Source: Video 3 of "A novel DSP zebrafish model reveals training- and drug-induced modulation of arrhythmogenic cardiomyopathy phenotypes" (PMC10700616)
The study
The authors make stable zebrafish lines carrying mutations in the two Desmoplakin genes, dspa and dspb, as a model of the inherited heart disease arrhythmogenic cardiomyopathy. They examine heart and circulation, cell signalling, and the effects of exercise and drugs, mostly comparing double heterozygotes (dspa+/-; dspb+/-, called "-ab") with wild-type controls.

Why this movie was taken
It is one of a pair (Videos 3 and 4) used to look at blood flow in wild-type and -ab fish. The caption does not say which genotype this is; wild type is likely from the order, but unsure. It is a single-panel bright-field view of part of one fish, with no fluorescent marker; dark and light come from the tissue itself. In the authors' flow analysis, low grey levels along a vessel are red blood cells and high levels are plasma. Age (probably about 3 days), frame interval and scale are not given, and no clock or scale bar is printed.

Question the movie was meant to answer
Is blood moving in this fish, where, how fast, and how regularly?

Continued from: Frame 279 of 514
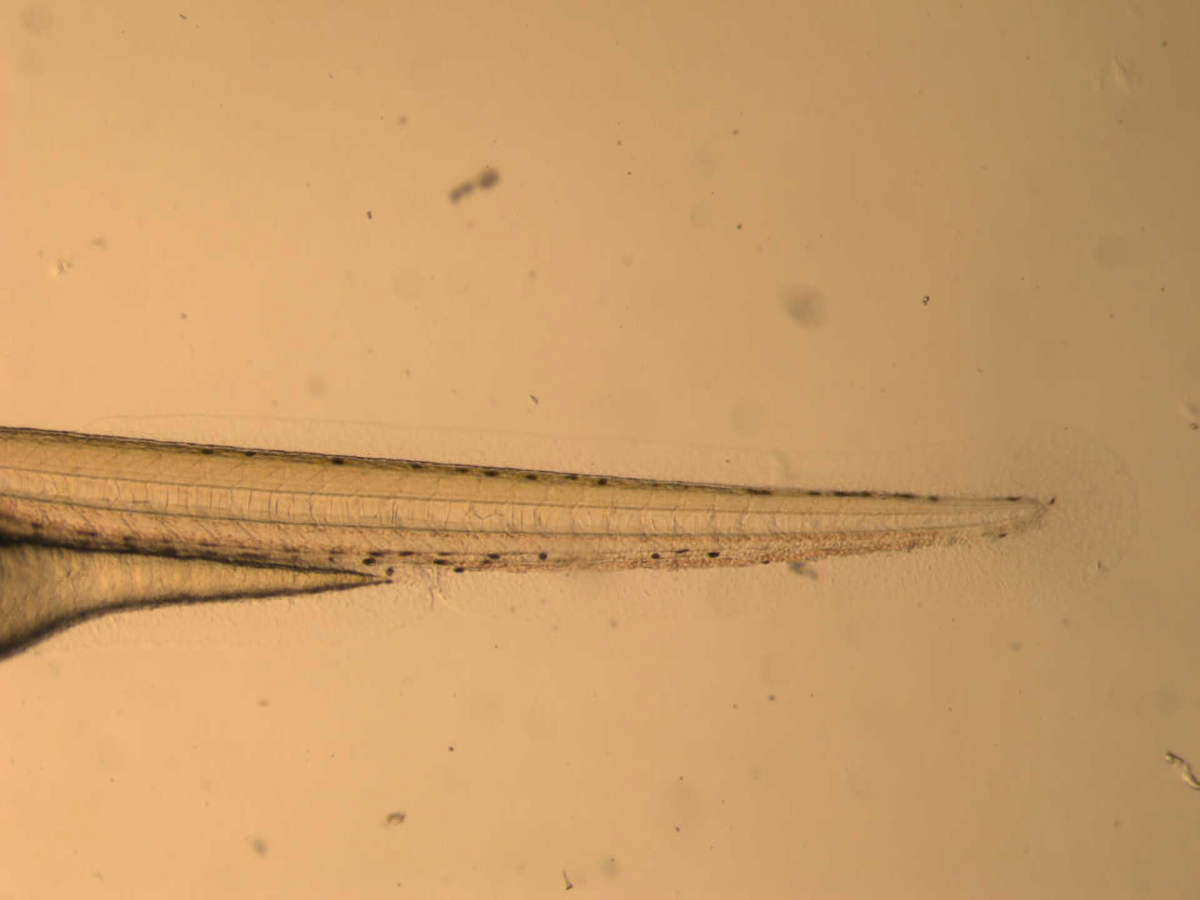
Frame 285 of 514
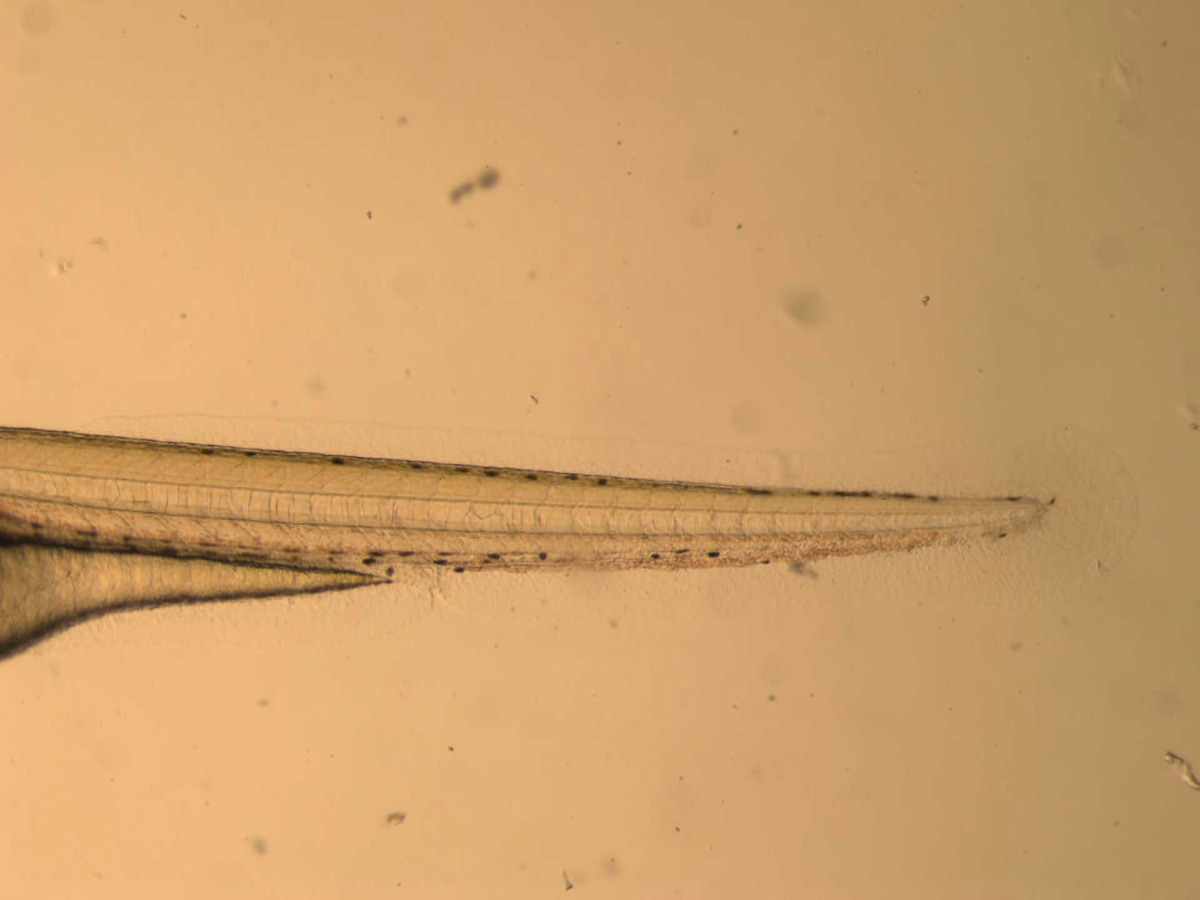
Another beat arrives, and the vein follows the artery. Caudal arterial cells drift slowly tailward at about a fifth of a somite per picture step, then jump to more than half a somite for two steps. Venous cells continue at their steady pace for the first two steps and quicken by about a seventh only in the third. The venous rise is small and late, as expected after pressure crosses many small branches.

The plexus also shows what is not circulating. Along the ventral tail red cells stream headward, but the granular tissue between the caudal artery and this vein keeps its texture. It is probably haematopoietic stroma and lodged blood-forming cells, since in zebrafish the caudal haematopoietic tissue consists of a venous plexus with stromal cells between its branches (PMC9977867). The somite boundaries and notochord cells hold still, and genotype stays unresolved.

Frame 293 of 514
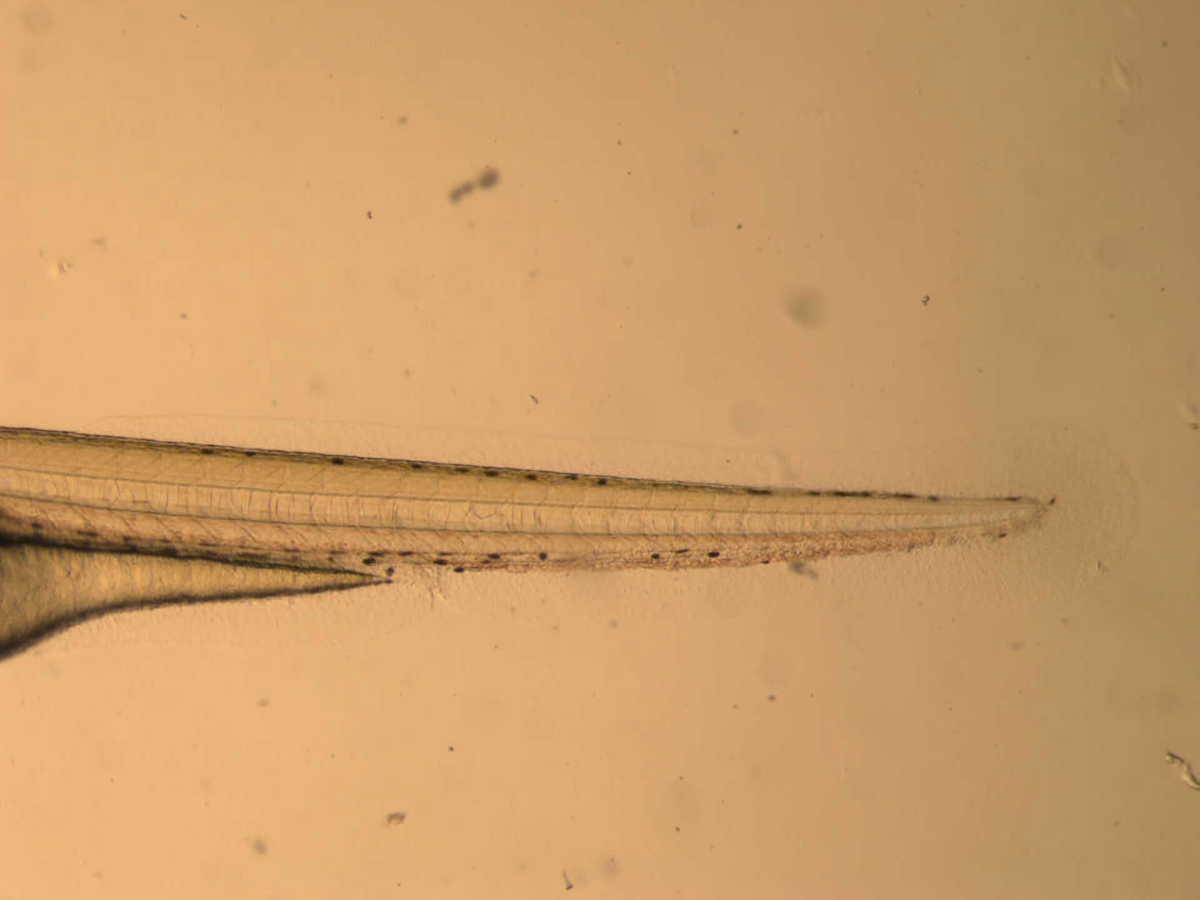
The arterial stream falls back to its slow phase. As the surge ends, caudal arterial cells move tailward at about a quarter of a somite per picture step, while venous cells above the yolk extension keep going headward at more than half a somite. The vein thus outpaces the far caudal artery between beats, probably because side vessels have already drawn blood from that artery before the tip, whereas the vein over the yolk has gathered their return.

The next new picture comes after too long a gap for the cells to be matched reliably, so the rest of this beat cannot be followed. Elsewhere the intersegmental vessels remain visible routes for red cells, confirming that they are perfused. The vessels do not drain or congest, the trunk muscle stays at rest, and genotype remains open.

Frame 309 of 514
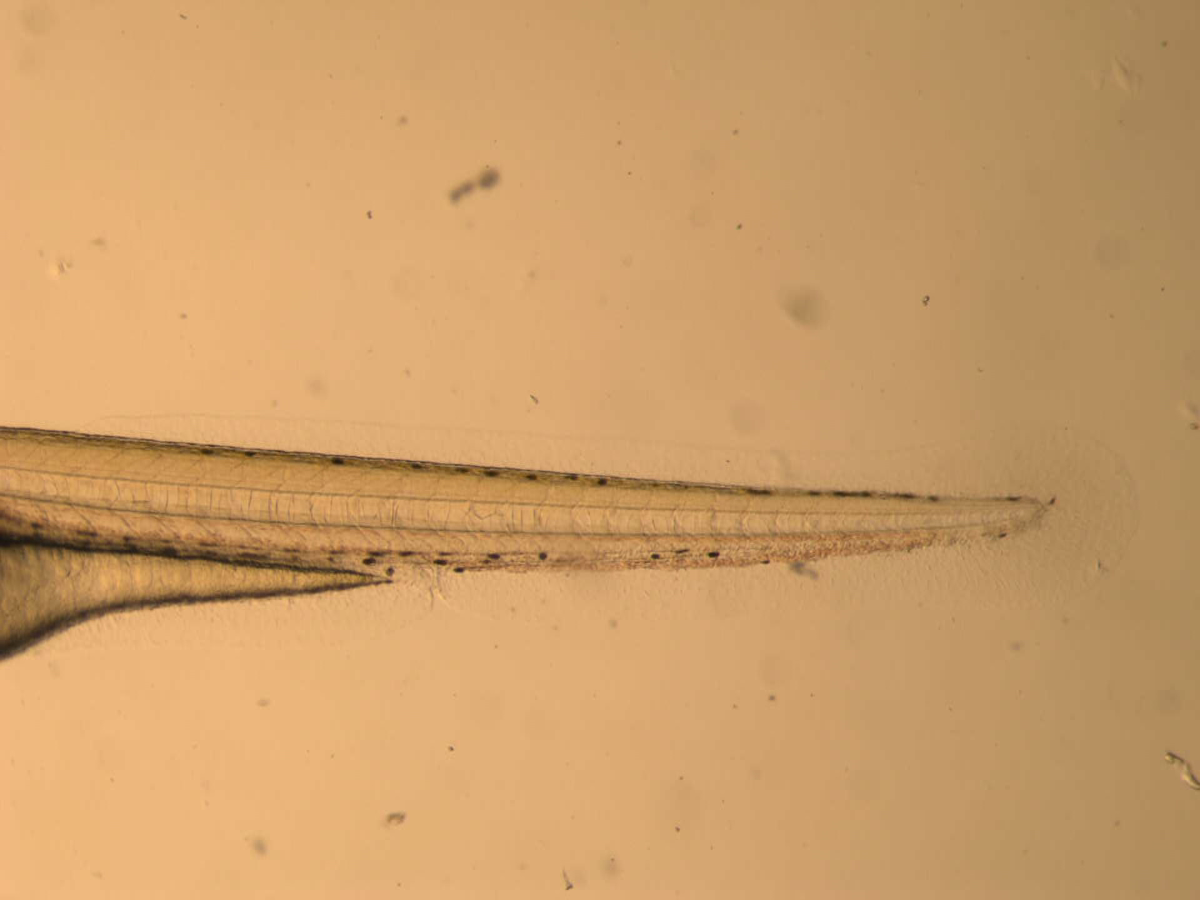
Two heartbeats pass, and the arterial rhythm repeats. Caudal arterial cells slow to about a fifth of a somite per picture step, and slow to nearly the same pace again one beat later, before accelerating to about half a somite at the end. Forward motion persists in each slow phase, so the run-off between ejections is much alike. Venous cells return headward at almost constant speed throughout.

Elastic arterial walls and vessel branching smooth each ejection, so filling stays level while the speed of the cells carries the heartbeat. The arrival of the slow phases about eight frames apart matches the earlier beats and shows no skipped cycle here. The tail plexus regains a little redness, within the fluctuation that passing cells cause. The axial muscle remains at rest, and genotype stays open.

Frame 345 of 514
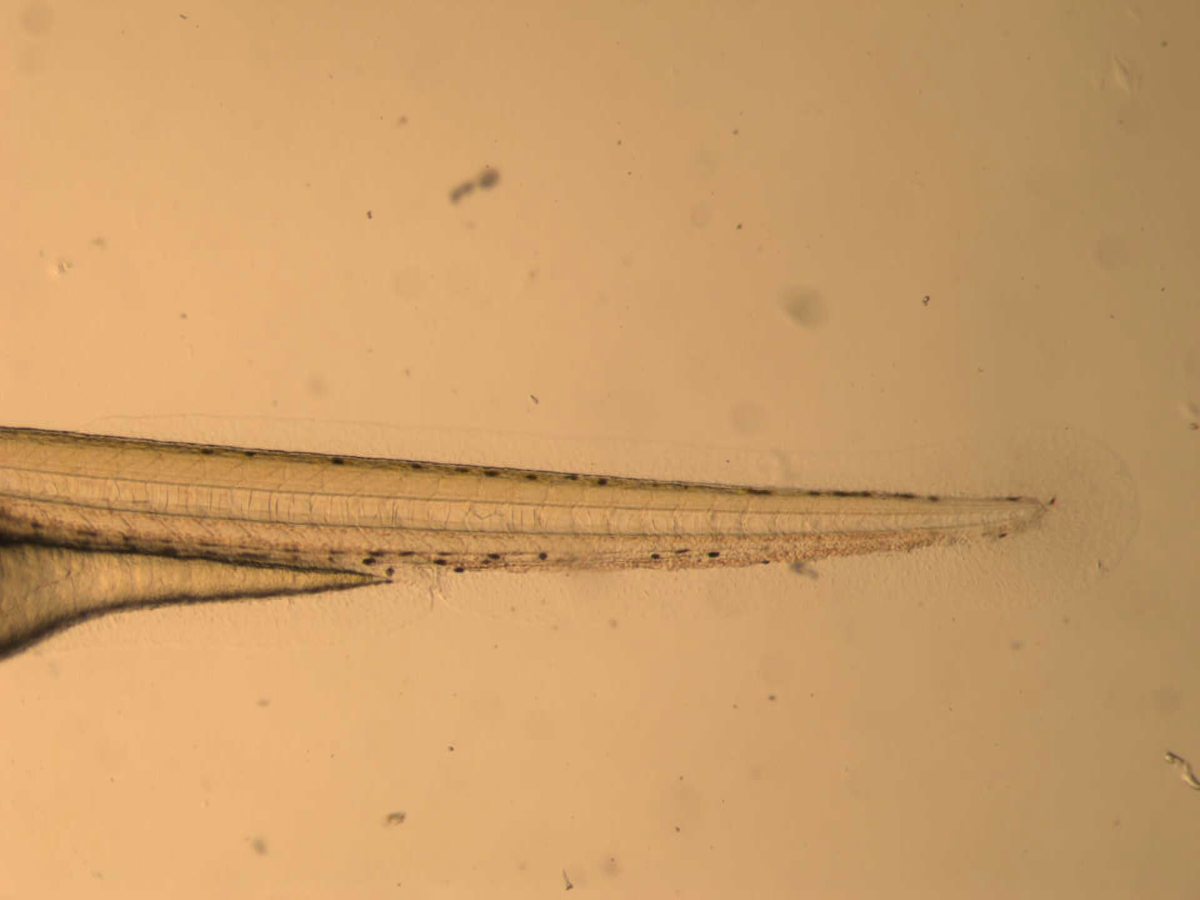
Four heartbeats pass, and the last intersegmental side loop shows how blood crosses the tail muscle. Near the tip, red cells climb one intersegmental vessel, arch along the dorsal edge and descend the next vessel toward the vein. Their pace is slow, less than a tenth of a somite per picture step, compared with a fifth to a half in the artery that feeds them. Such narrow routes resist flow and give time for exchange, though zebrafish larvae at this stage also take up oxygen by diffusion.

The ventral plexus carries its cells headward over the same beats, at about a quarter of a somite per step, quickening where it gathers into the vein above the yolk extension. The streaming cells rule out an arrest that left blood stranded here, at least in these vessels. A milder pumping defect could still coexist with this flow. The trunk muscle stays at rest, and genotype remains open.

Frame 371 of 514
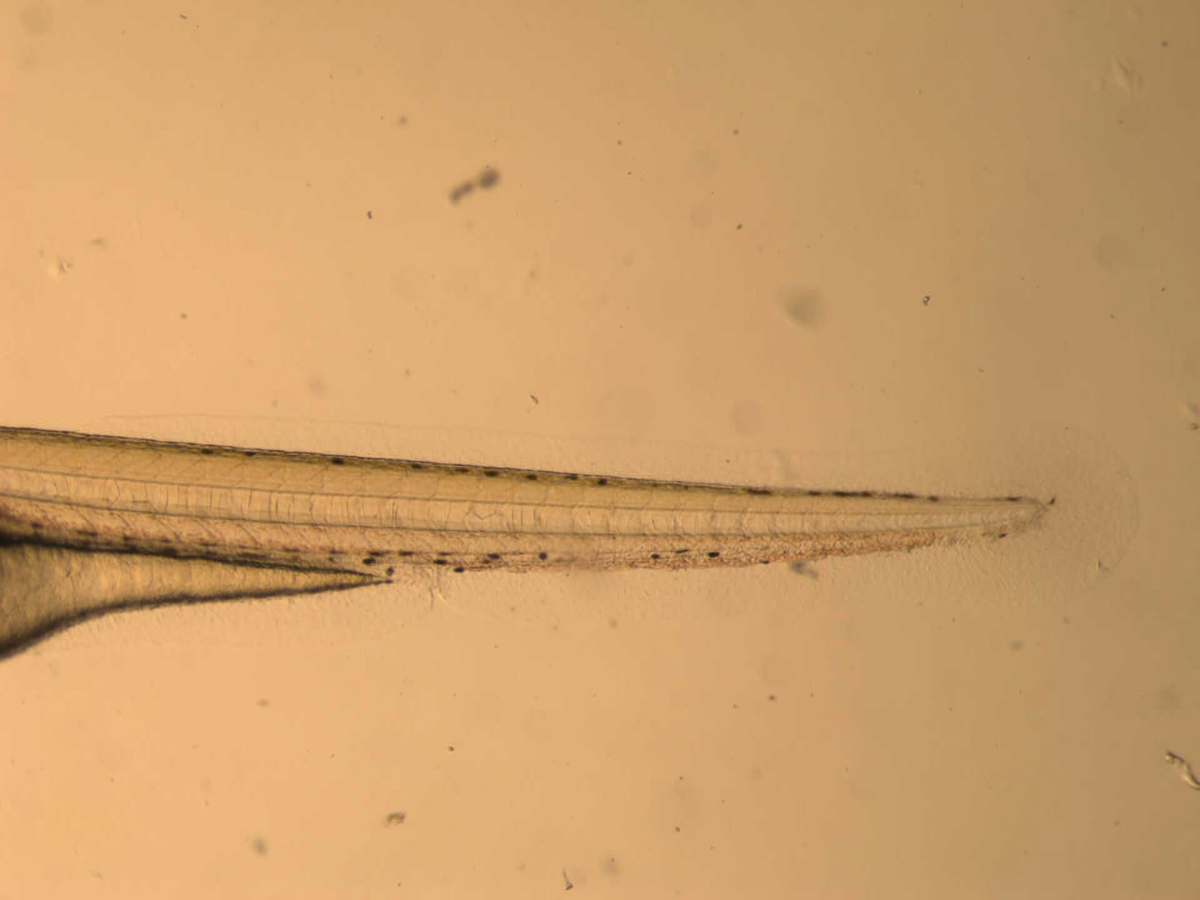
Three more beats drive the loop unchanged. Red cells surge and slow in the artery, and venous cells return headward in every new picture, between a half and two thirds of a somite per step. That narrow range means venous return hardly feels the heartbeat, although the artery feeding the tail varies about threefold in speed.

The tissue also looks healthy: the muscle stays translucent, with none of the clouding that accompanies dying tissue, and the notochord keeps its shape. That appearance is weaker evidence of perfusion than the moving cells, because zebrafish embryos can survive several days without circulation (PMC7554775). A modest pumping defect could therefore still leave the tissue normal, but it would have to be one that permits this steady pulsed flow. The axial muscle remains at rest, and genotype stays open.

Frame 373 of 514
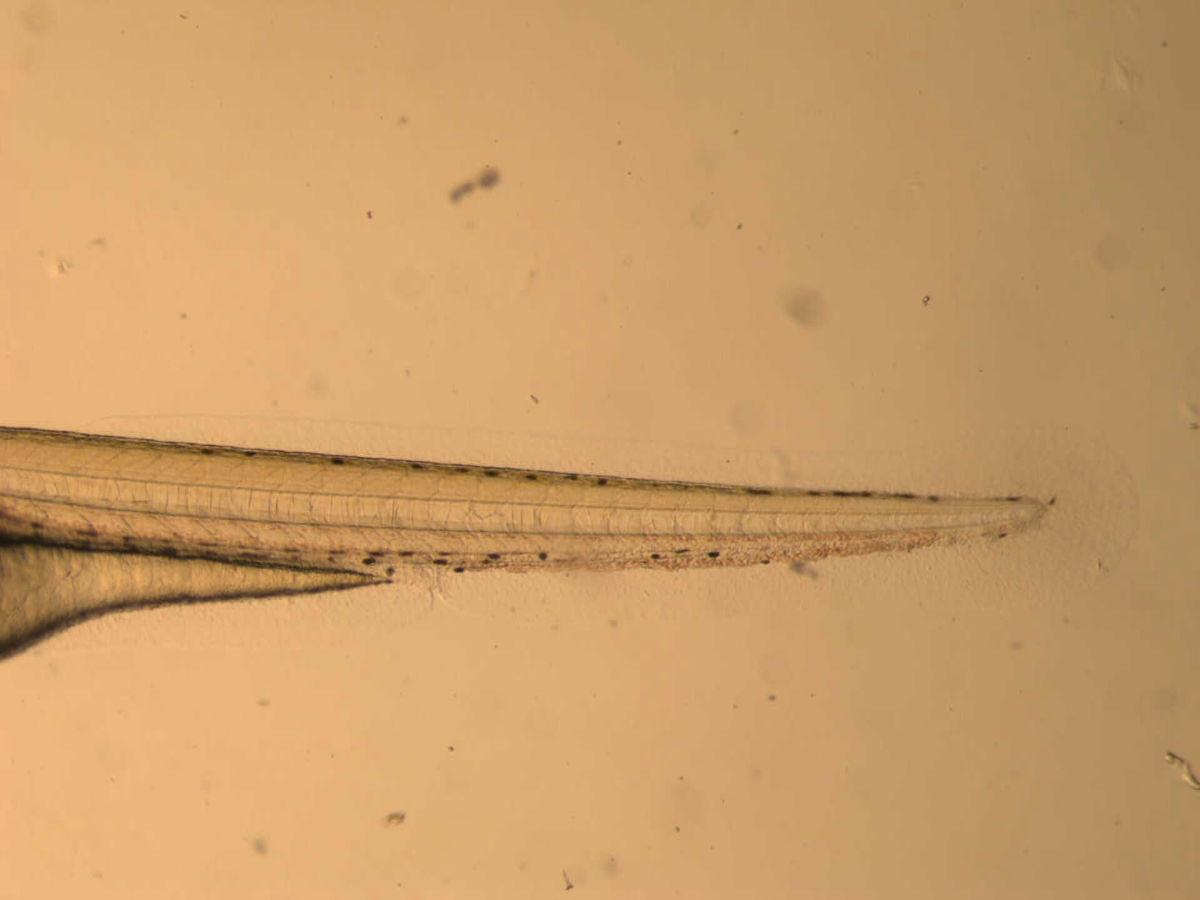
The tail is between ejections. Across the one new picture in these two frames, caudal arterial cells advance tailward by only about a fifth of a somite, while venous cells above the yolk extension advance headward by about half a somite. Both displacements are clear, so cells do keep moving when the ventricle is probably refilling. Elastic recoil of the vessels nearer the heart is the likely source of this diastolic run-off.

Near the tip, clusters of red cells round the bend from artery into the plexus, so the tip is a working turn and not a dead end. The slight change in plexus tint comes with this replacement of cells; the muscle beside it keeps its tint, so colour rendering alone is an unlikely cause. The axial muscle stays at rest, and two frames cannot speak to regularity or genotype.

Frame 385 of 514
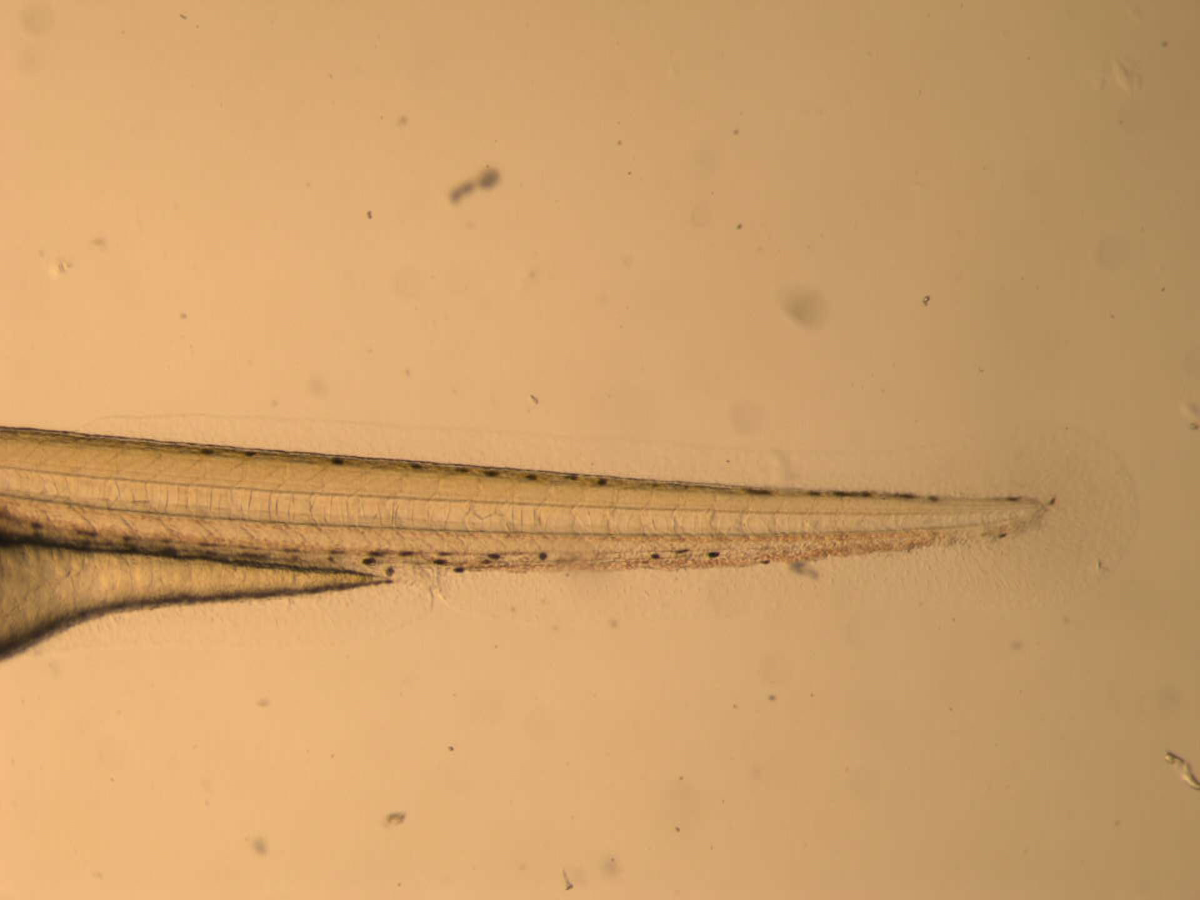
One full ejection sweeps through the caudal artery. Its red cells speed up to more than half a somite per picture step, slow to a third, then creep at less than a fifth before a new rise begins. The rise takes about one picture and the decay two or three. This quick upstroke and slower decline are the usual shape of an arterial pulse, with the ventricle pushing briefly and the vessels recoiling for longer.

Venous cells quicken slightly as the arterial surge fades and never stop. The blood-filled bands do not widen, and the surrounding tissue shows no swelling, so venous return is not backing up here. In larvae with serious heart failure, oedema usually appears first around the heart and yolk, which are mostly out of view. The axial muscle stays at rest, and one normal-looking pulse does not reveal the genotype.

